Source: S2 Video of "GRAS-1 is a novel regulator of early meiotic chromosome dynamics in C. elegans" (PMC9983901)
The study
The authors examine what GRAS-1, the worm relative of mammalian GRASP/Tamalin and CYTIP, does in the germline during early meiotic prophase, using mutants, fixed staining and live imaging of chromosome movement.

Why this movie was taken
GRAS-1 carries a C-terminal serine/threonine cluster (SSTS) that can be phosphorylated. Four panels compare leptotene/zygotene nuclei in live, levamisole-treated young adult hermaphrodites: wild type (top left), gras-1 null (top right), gras-1PM (phosphomimetic, SSTS changed to DDDD; bottom left) and gras-1PD (phosphodead, AAAA; bottom right). Grey signal is SUN-1::mRuby, a nuclear envelope protein; its bright aggregates mark chromosome ends. The coloured dots are probably manual tracking marks on aggregates; the paper does not explain their colours. Per the methods, nuclei were imaged every 5 s for one minute; no clock is printed, and the file has many repeated frames. Scale bar 5 µm.

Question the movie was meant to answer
Does changing the GRAS-1 phosphorylation sites affect how SUN-1 aggregates move, compared with wild type and the null mutant?

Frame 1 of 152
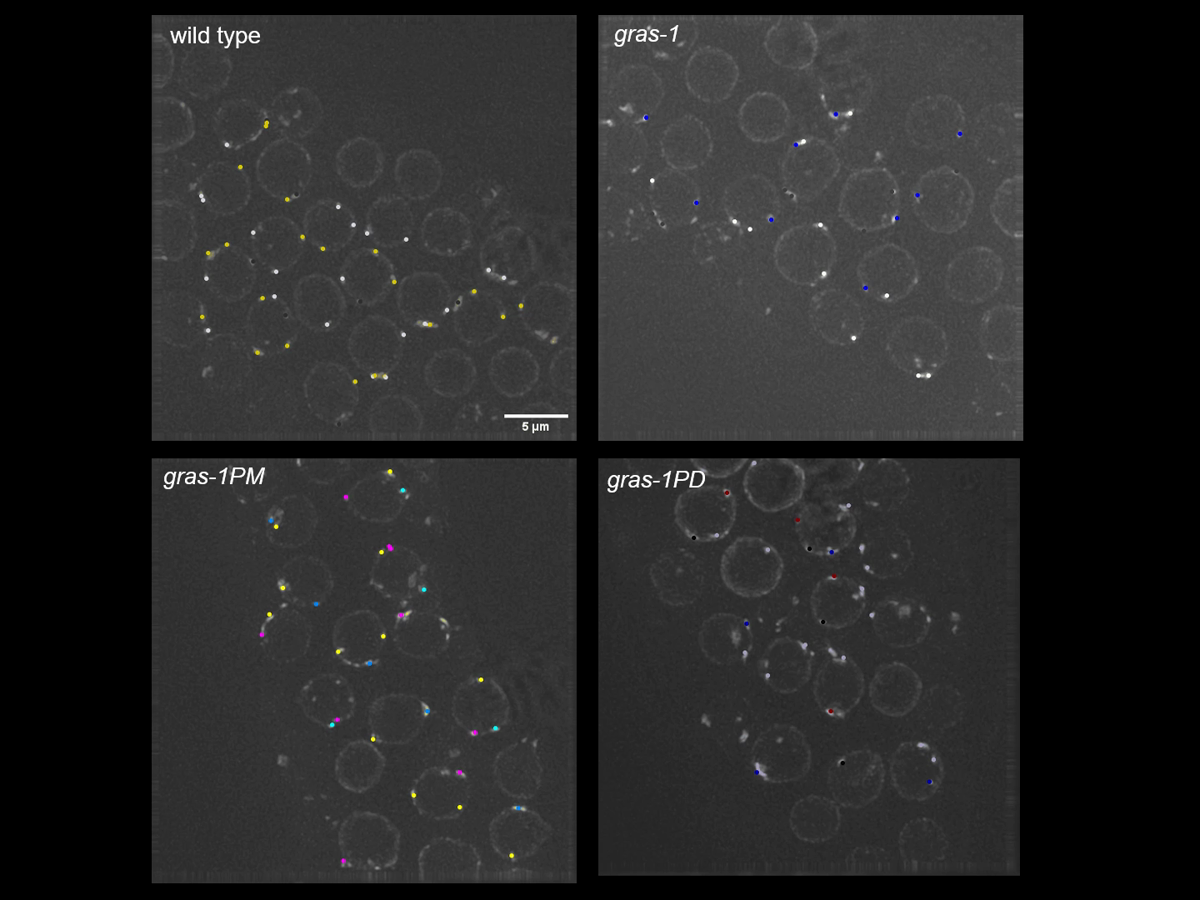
Germline nuclei in early meiotic prophase are preparing to pair homologous chromosomes by moving chromosome ends along the nuclear envelope. SUN-1 sits in the inner membrane and binds the KASH protein ZYG-12 in the outer one, forming a bridge from chromosomes to cytoplasmic dynein and microtubules. In earlier worm work, the kinase CHK-2 primes the proteins that bind the pairing centre at one end of each chromosome; these recruit PLK-2, which drives SUN-1 and ZYG-12 to gather there (PMC6823321, PMC3591285). Dynein-driven movement then helps homologues meet and tests their match before synapsis. An aggregate's path therefore reports the motion of an attached end, or of several ends moving together.

The experiment asks whether this motion depends on GRAS-1 and on the charge of its SSTS cluster, fixed as if phosphorylated in PM and unphosphorylatable in PD.

In all four genotypes SUN-1 outlines round nuclei, and many carry bright patches on the rim, some single and others grouped along one side, as in several PD nuclei. So neither GRAS-1 nor a phosphorylatable cluster is strictly needed to form aggregates. Neighbouring nuclei with smooth, even rims may be at another stage, or have their patches outside the imaged plane. One time point says nothing yet about speed, and the tracking dots hide some of the SUN-1 beneath them.

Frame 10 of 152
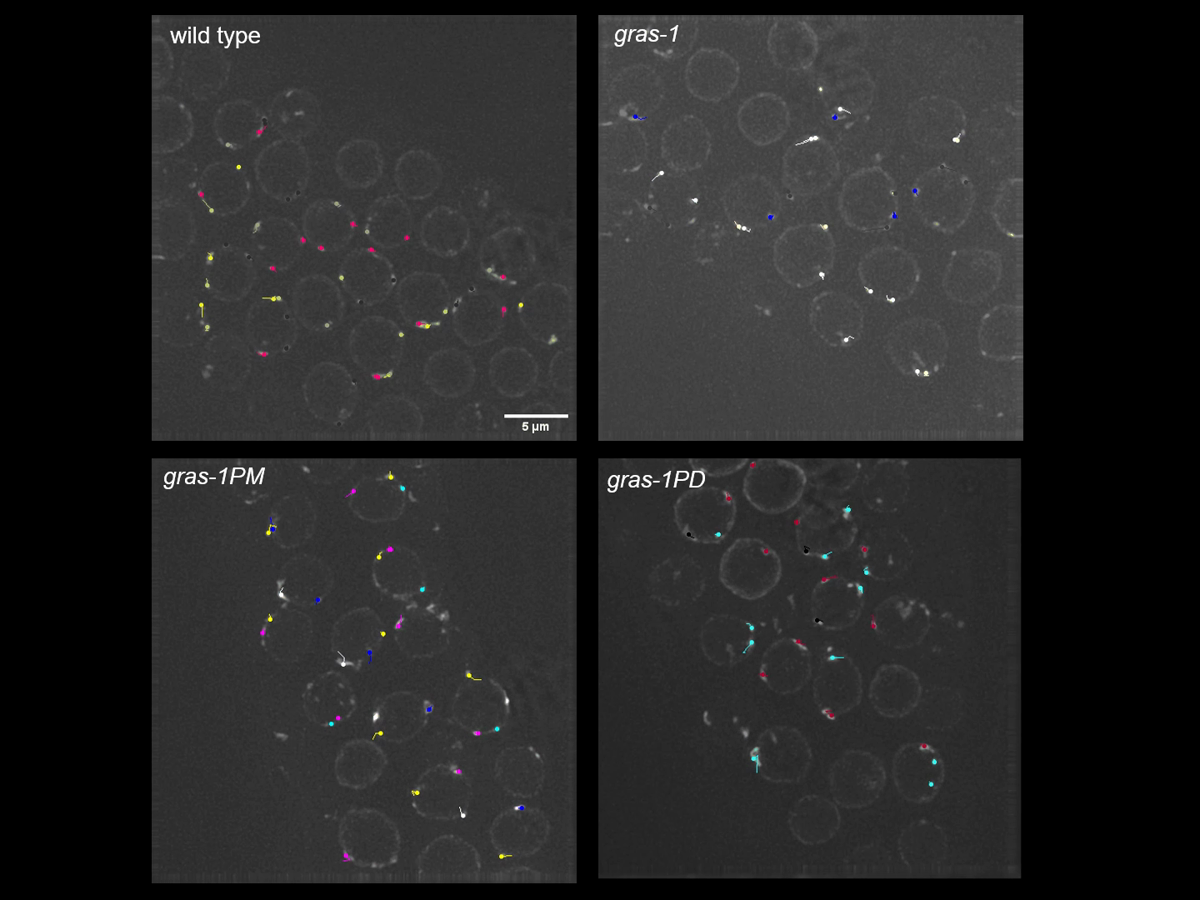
Chromosome ends are now being pulled along the nuclear envelope in all four genotypes, so the SUN-1–dynein link still transmits force without GRAS-1 and with the SSTS cluster in either fixed state. The nuclei hold nearly still while several aggregates shift by about 1 µm, and one faintly marked null aggregate slides about 1.8 µm along its rim, which makes drift of the whole worm an unlikely cause. The motion is uneven, since other aggregates barely leave their starting points, sometimes on the same nucleus. In one PM nucleus an aggregate slides along the rim while two others stay almost in place, as expected if each patch engages its own motors and microtubules.

In the null, two adjacent aggregates travel the same way along one rim, so they are probably physically linked or pulled by shared microtubules. Patches that faded, as in one PM nucleus, may have dispersed or left the focal plane.

The tracks hold only a step or two, too few to rank speeds. The marks change hue on the same aggregate, so hue does not identify a chromosome.

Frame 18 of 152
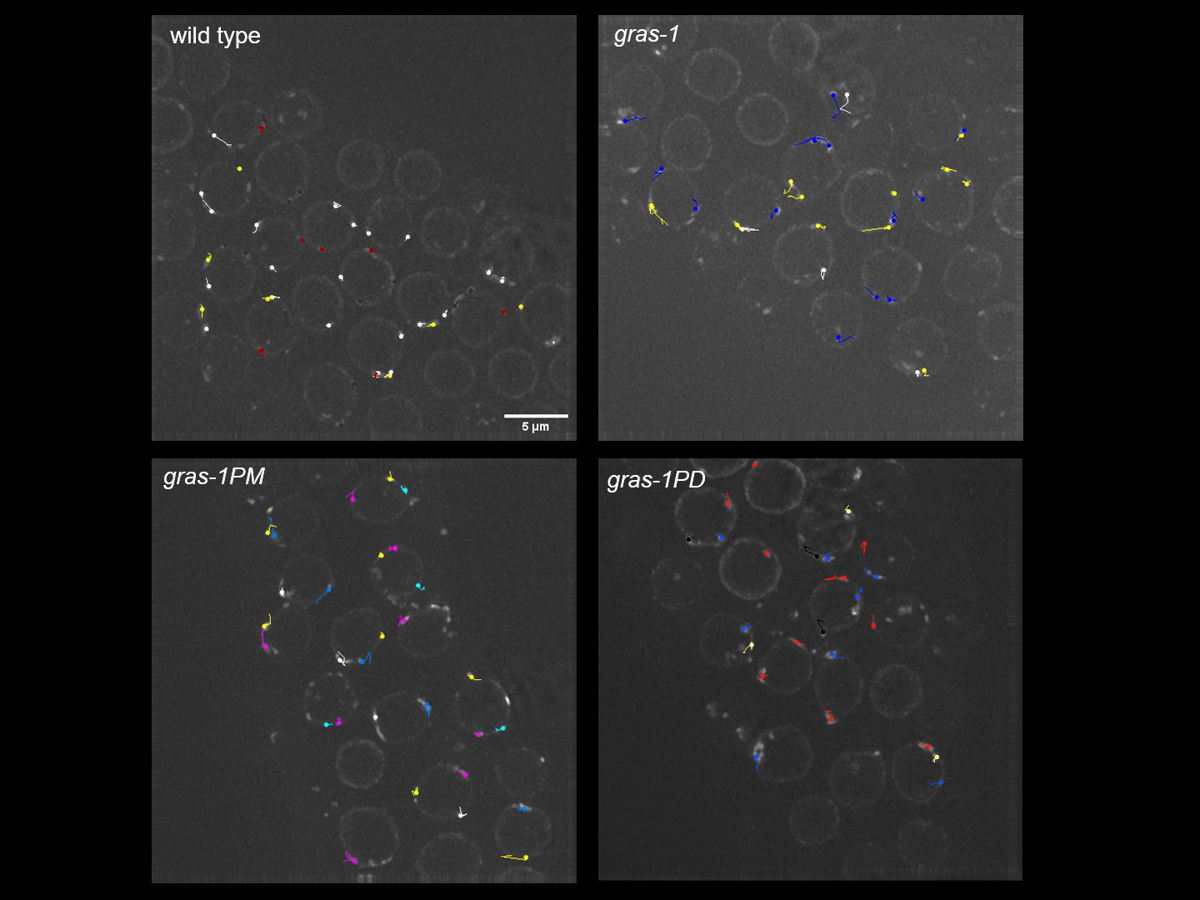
Chromosome ends are being driven back and forth along the envelope, with bursts, reversals and pauses, as expected if dyneins on opposing microtubules engage and let go by turns. In PM, one aggregate that had moved along its rim reverses and runs about 2 µm back. In the null, two neighbours slide apart and then return.

The null pair I suggested might be linked has separated, with one patch advancing about 1 µm as the other stays, so any connection was loose or temporary. On another null nucleus two patches close from about 2 µm to 1 µm. Such encounters could let homologues test each other, but neither identity nor pairing is visible here.

Most wild-type aggregates stay local, though one runs over 1 µm. PD mixes short paths with an excursion of about 1.5 µm. Longer paths look commoner in the null than in wild type, but a few steps cannot yet separate a GRAS-1 effect from differences between nuclei.

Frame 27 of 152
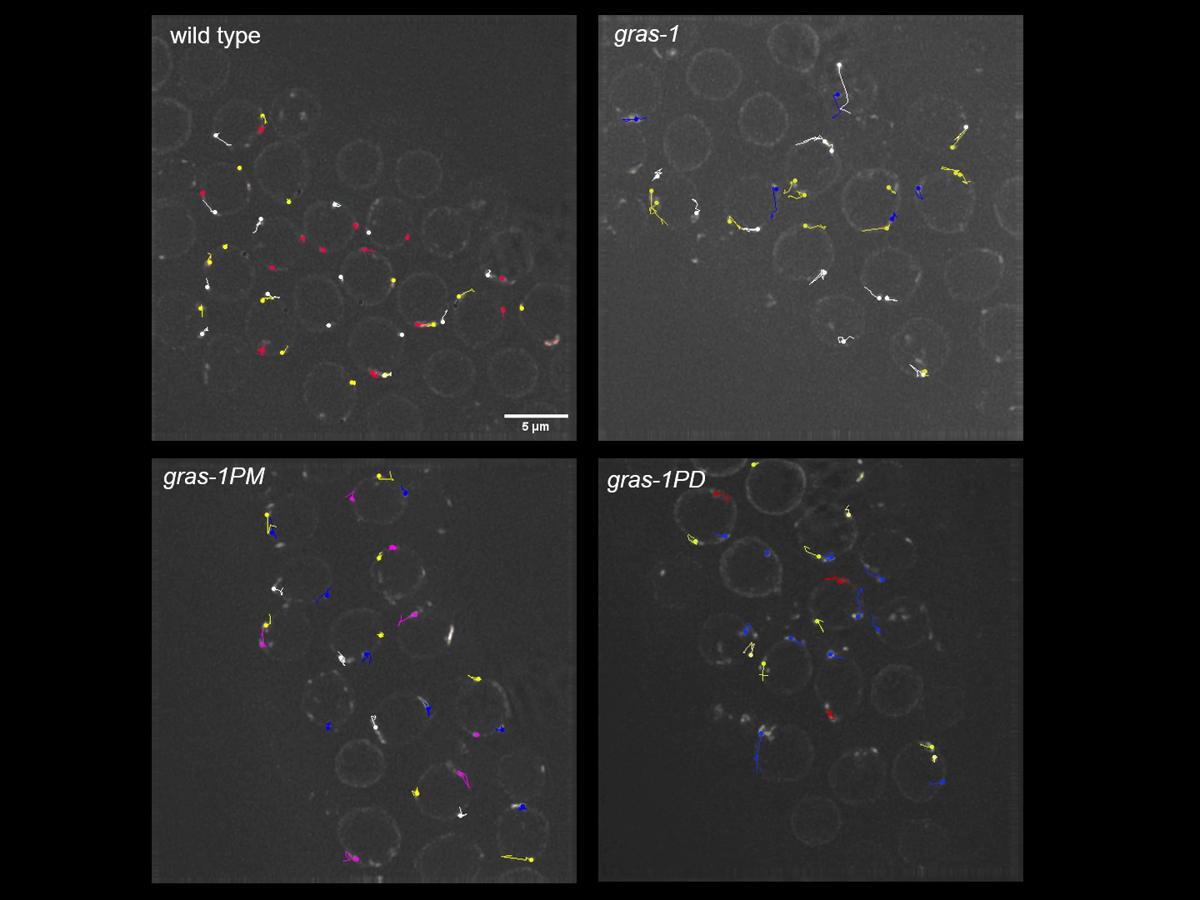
Chromosome ends keep moving in bursts and pauses, and with longer histories the wild-type paths still look shorter than the null ones. In the null, one aggregate runs about 2.5 µm along its envelope, most of it in one burst, while its neighbour shifts little. Two null aggregates that had been almost touching move about 2 µm apart, so close contact need not mean stable pairing; they may have been non-homologues, or simply not yet held by synapsis.

In PD, one aggregate slides about 1.6 µm along the rim and then nearly stops, as if its motors had let go or met opposing pull. In PM, several separate untracked SUN-1 patches on one rim join into a continuous arc nearly 3 µm long, then gather into a short rod farther along the same side. A group of ends was probably drawn together along one path, much as wild-type aggregates fuse and disperse in earlier work (PMC2991264).

Among wild-type aggregates whose dark marks were hard to see, one has covered about 1.2 µm, but most stay local. Neither phosphosite mutant clearly matches wild type or null yet.

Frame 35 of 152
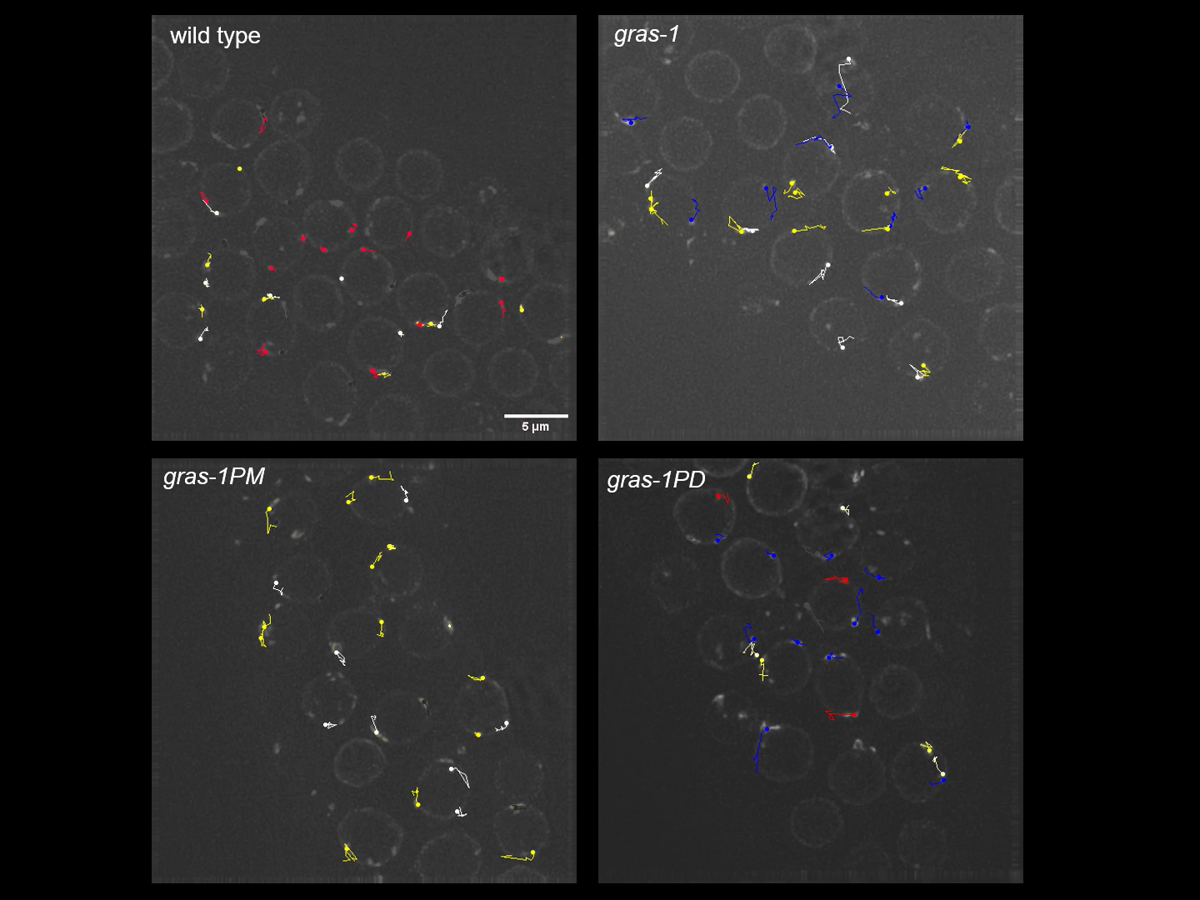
Chromosome ends in PD are now making longer excursions, so dynein can still carry them far when the SSTS cluster cannot be phosphorylated. One PD aggregate slides about 2 µm along its rim, and on another nucleus a patch runs about 1.4 µm and stops within roughly 0.5 µm of a neighbour. That could be a homology test or simply shared microtubules. The null shows both outcomes: two patches about 0.6 µm apart separate to about 1.6 µm, another brief contact that did not hold, while the pair that had travelled along one rim side by side and then parted closes again to within about 0.5 µm. Its two ends may be loosely linked or repeatedly pulled along the same microtubules.

Most PM aggregates take steps of about 1 µm or less, some back and forth. An elongated untracked PM patch shrinks to a compact spot, either because its ends were drawn together or because part of it left focus.

Wild-type aggregates still move little. Many of their marks are now nearly the same tone as the SUN-1 signal and have not clearly ended, so the few conspicuous tracks are only part of the sample. The mutant panels hide some marks the same way, so a ranking remains uncertain.

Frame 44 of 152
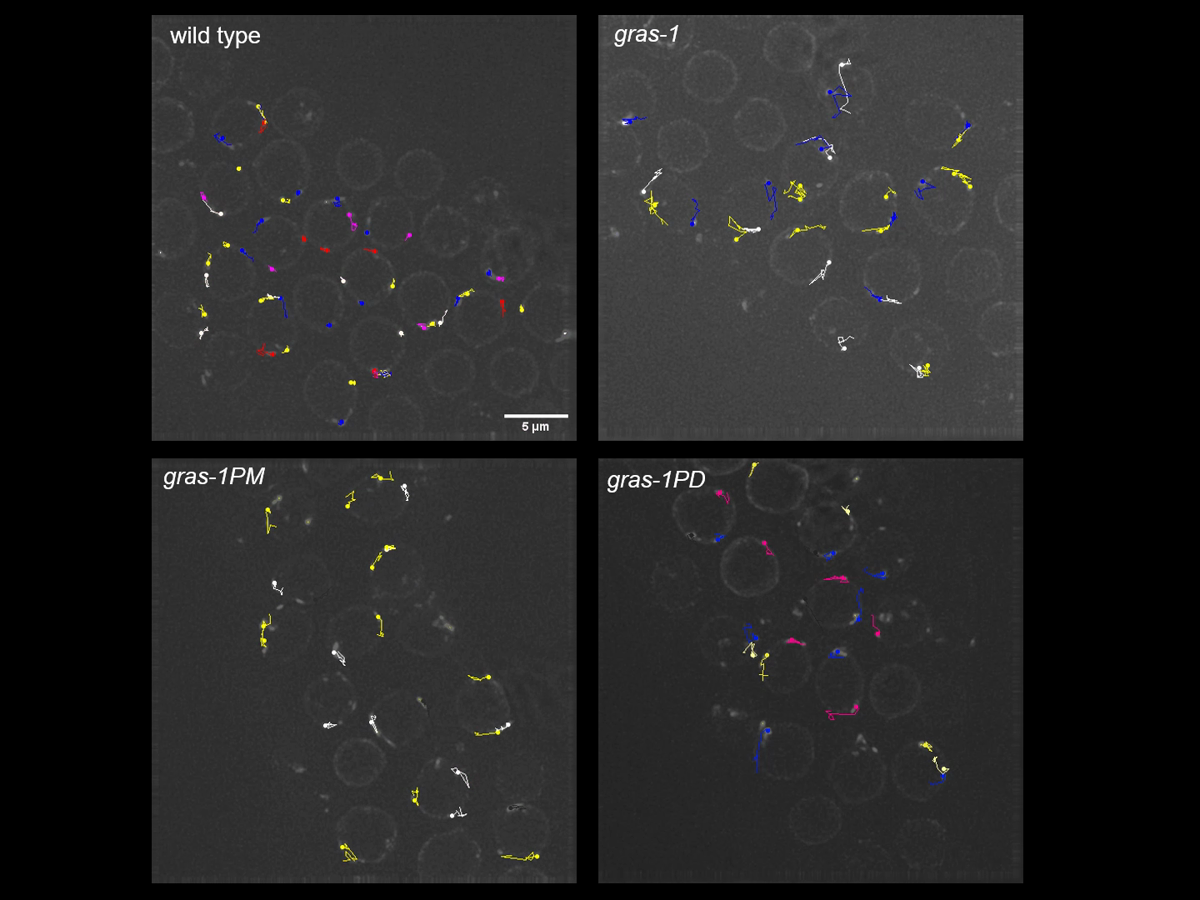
Chromosome ends in PM can also make fast runs. One aggregate that had stayed put slides about 1.6 µm along its rim in a single 5 s step, roughly 0.3 µm/s, and stops about 1 µm from a neighbour, so dynein still pulls hard with the SSTS cluster fixed in the charged state. The compact untracked PM patch spreads into several spots, so its ends were probably only loosely grouped, though focus could contribute.

In the null, contacts keep forming and failing. One pair widens from about 1 to 2 µm, while the pair that had just separated appears to come together again, which suggests repeated encounters without lasting attachment. Most PD aggregates move under 1 µm, and the close PD pair stays together, perhaps held by early pairing or simply unpulled.

The wild-type paths are easy to see again. A few span 1–1.5 µm, but most remain local, so the contrast with the null now rests on more aggregates.

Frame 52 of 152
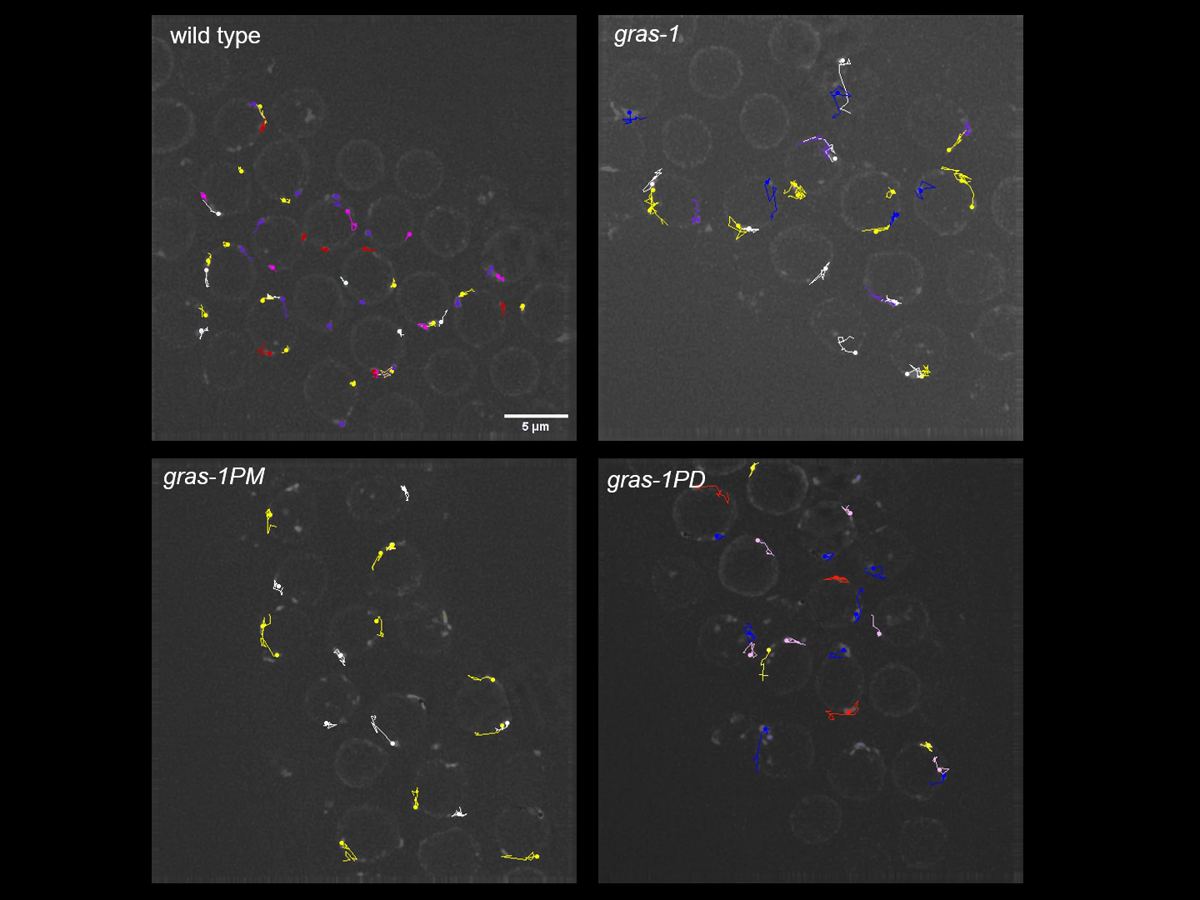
Chromosome ends are making long runs in both phosphosite mutants. Two PM neighbours part when one slides about 1.4 µm along its rim in a single burst and then nearly holds there, widening their gap from about 1 to over 2.5 µm. Another PM aggregate covers over 2 µm in two successive moves, following the arc of SUN-1 that had stretched ahead of it, probably a string of ends drawn along the same path. On a third PM nucleus, the aggregate that had stopped about 1 µm from a neighbour closes to within about 0.5 µm. In PD, one aggregate that had stayed near its start runs almost 2 µm along the rim in the last 5 s, its endpoint hidden by the label, so the phosphodead cluster also permits fast runs.

In the null, one pair separates further as one member runs about 1.6 µm, while another closes from about 2 to 1 µm, so encounters and losses continue together. Most other PD ends and nearly all wild-type ends stay local; one wild-type aggregate moves about 1 µm. At least two PM tracks on one nucleus have ended, perhaps because those patches left focus.

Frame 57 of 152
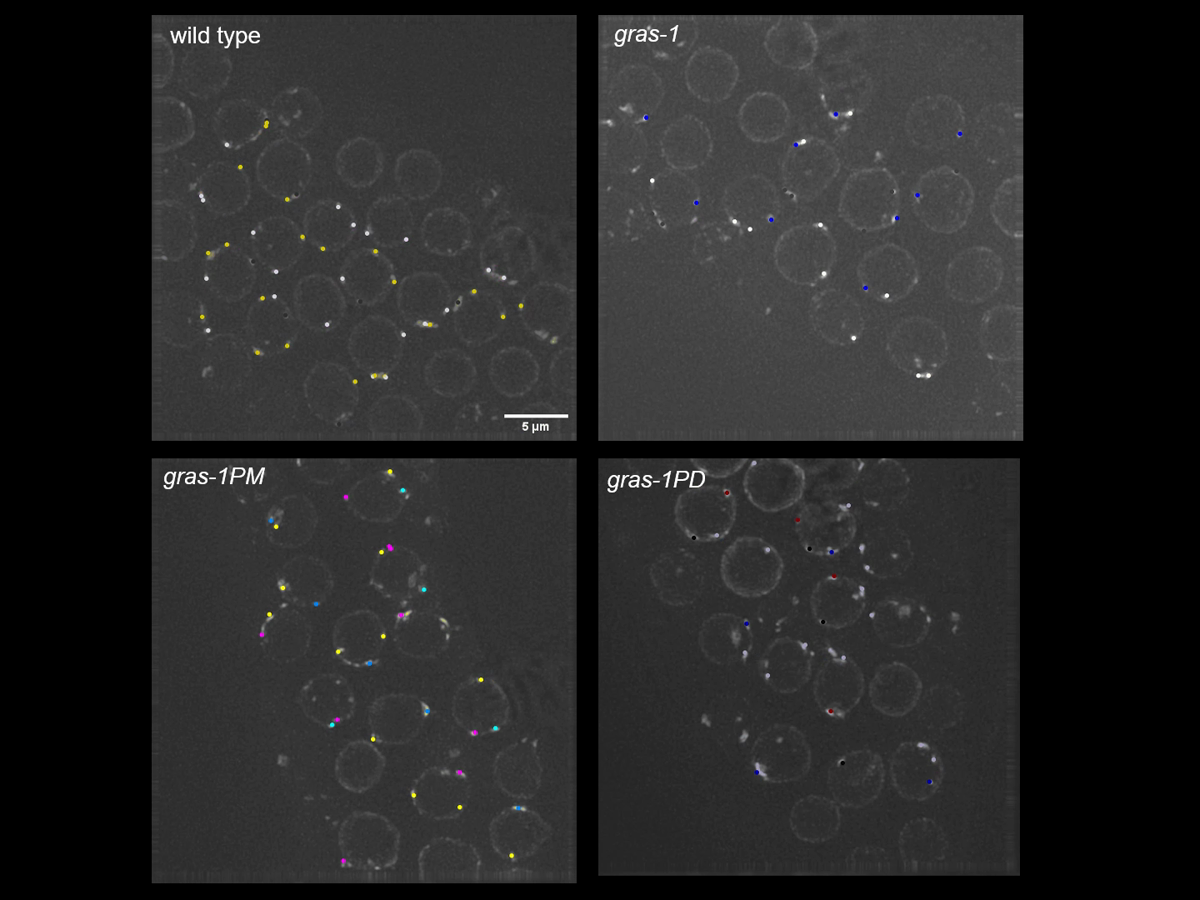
The recording has restarted, so the chromosome ends did not jump back. In all four genotypes at once, the SUN-1 pattern matches the first frame, with no track histories, and the rims are bright again. The gradual dimming before this, shared by rims and aggregates in every genotype while nuclei held their places, was probably mostly photobleaching and not dispersal of SUN-1.

The return to the start allows a net comparison across the imaged minute. One null aggregate, first about 1 µm from its neighbour, ended near the opposite side of its nucleus, roughly 4 µm away. Two other null aggregates that began side by side each travelled almost 3 µm along their nucleus and ended within about 1 µm of each other, despite parting on the way. One PD aggregate travelled about 3.5 µm along its rim, and one PM aggregate about 2.5 µm, ending close to another. Most wild-type ends finished within 1 µm of where they began, the longest shifts being about 1.5 µm.

So wild-type GRAS-1 may restrain movement, and each fixed charge state may loosen that restraint; both PM and PD, with many short paths and a few long ones, look intermediate. These are selected tracks from one field per genotype.

